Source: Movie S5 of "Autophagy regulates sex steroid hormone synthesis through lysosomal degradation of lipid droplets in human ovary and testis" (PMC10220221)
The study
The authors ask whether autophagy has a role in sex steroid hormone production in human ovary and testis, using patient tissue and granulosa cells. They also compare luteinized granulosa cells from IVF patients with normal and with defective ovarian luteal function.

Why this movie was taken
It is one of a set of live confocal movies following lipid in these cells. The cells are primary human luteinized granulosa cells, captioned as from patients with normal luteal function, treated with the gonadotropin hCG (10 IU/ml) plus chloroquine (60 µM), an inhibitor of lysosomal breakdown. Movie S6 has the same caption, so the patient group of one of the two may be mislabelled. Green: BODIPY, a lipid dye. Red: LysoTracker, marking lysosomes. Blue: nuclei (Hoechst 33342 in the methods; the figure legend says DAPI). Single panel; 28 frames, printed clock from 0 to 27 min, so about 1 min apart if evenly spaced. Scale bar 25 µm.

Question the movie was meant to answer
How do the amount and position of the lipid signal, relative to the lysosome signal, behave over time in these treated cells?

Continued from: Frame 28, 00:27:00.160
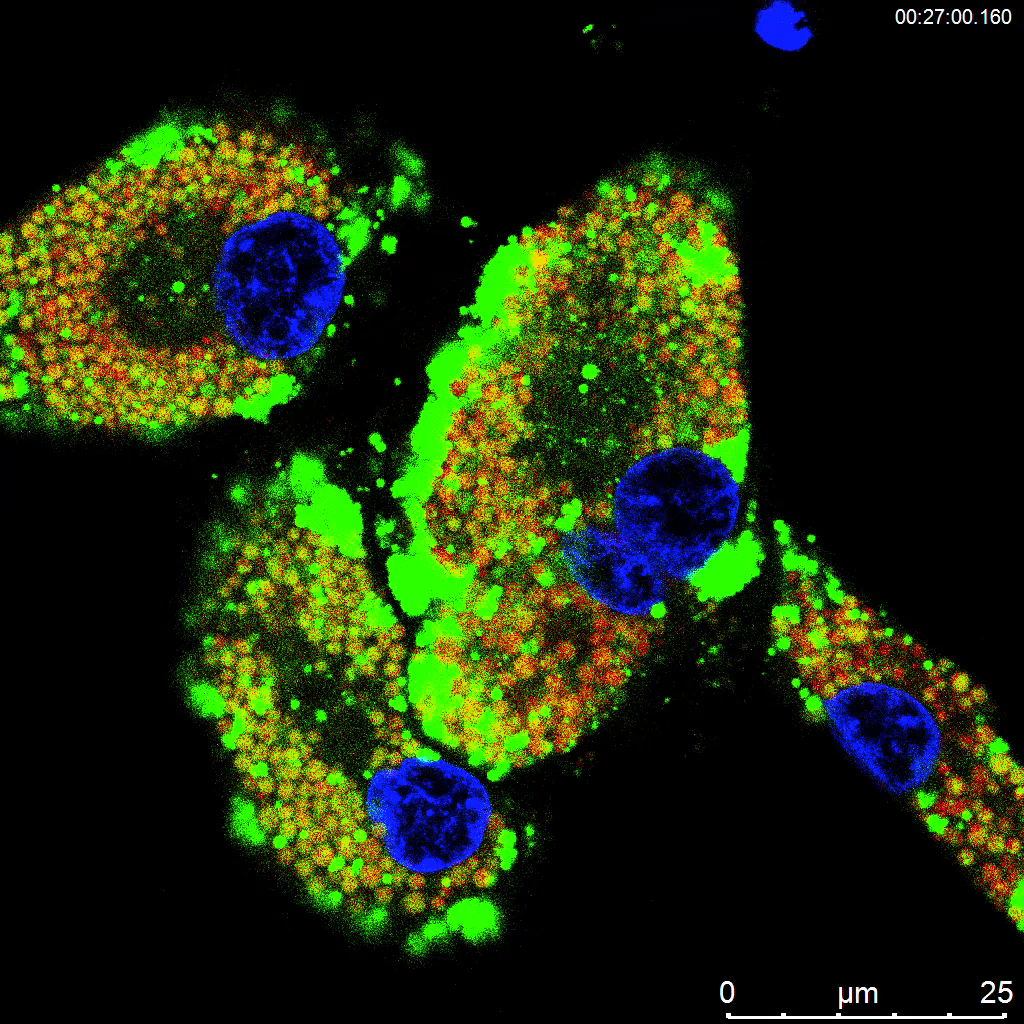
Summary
Luteinized granulosa cells store cholesterol esters in droplets and draw on them for progesterone synthesis when hCG acts through cAMP. Cytosolic lipases or lysosomes can free the cholesterol; chloroquine hinders the lysosomal route. From the start, these cells keep BODIPY-bright droplets at their margins and contacts. Vesicles just over 1 µm wide, probably chloroquine-swollen lysosomes, fill much of the cytoplasm with mixed LysoTracker and BODIPY signal. All dyes brighten early, steeply over the first 8 minutes, while nuclei keep their size; the dyes are probably still loading, as they seem to be in an untreated companion movie.

The clearest change is in shape. The large cell is already advancing by about 0.5 µm per minute, releases one corner at 6–7 minutes, shortens from 8 to 16 minutes, pauses to 20, then shortens again, slowing by 27. The cell beside its nucleus moves with it, while its other neighbour narrows by 20 minutes. Droplets pack into denser bands as margins draw in. Resident nuclei keep their chromatin texture, so there is no clear sign of death.

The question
The movie answers partly. Marginal droplets persist from 0 to 27 minutes, largely apart from LysoTracker vesicles, with no sustained inward stream. Their rearrangement mostly follows cell movement and contraction. The best candidate for lipid meeting a lysosome is one site in the large cell: a LysoTracker-rich vesicle sits beside a BODIPY patch from 2 minutes, BODIPY at that spot doubles at 17–20 minutes, and a round body strong in both dyes persists from 24 minutes. Merging, overlap and a shift in focus all remain possible. Many other vesicles look richer in BODIPY relative to LysoTracker at 27 than at 8 minutes. In the two cells across the gap this is because LysoTracker falls by about a third while BODIPY hardly changes; bleaching or lost acidity could do that. The ratio also rises in an untreated movie, so it is no sign of chloroquine. Total lipid cannot be judged through saturation and dye loading. Untreated companion movies also keep droplets at the margins, with narrower LysoTracker puncta, which supports lysosome swelling here but not lipid retention. Movie S6, with the same caption, lacks this packing of mixed vesicles, so the cells respond variably or the caption is wrong. No hCG-only movie exists to test blocked breakdown.

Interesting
1. The large cell detaches and contracts while its neighbour moves similarly. Movement is certain; cAMP-driven rounding, drug or light stress, mechanical coupling and independent migration are all possible. The labelled area also shrinks in S6 but not in two untreated movies over the same time, which weakly favours the drugs. Imaging each drug alone at low light, with a membrane marker and ROCK inhibitor, would help separate them.

2. Two nuclear bodies overlap, separate at 25 minutes, then overlap again. The smaller one lies among its own vesicles and cleared zone, behind a droplet seam and, later, in a rounded lobe. Two overlapping cells are therefore most likely, a binucleate cell next, a joined lobe least. Z-stacks with lamin and membrane labels would decide.

3. Droplets stay mostly peripheral while a zone beside the nucleus stays poor in droplets and vesicles. One droplet in it grows brighter and wider from 8 to 16 minutes without LysoTracker. The layout is clear; its cause is a guess. The zone may hold ER, Golgi or mitochondria, so droplet cholesterol might have to travel across the cell. Displacement by chloroquine swelling is less likely, since untreated cells also keep droplets at their edges. Organelle markers and cytoskeletal inhibitors would test this.

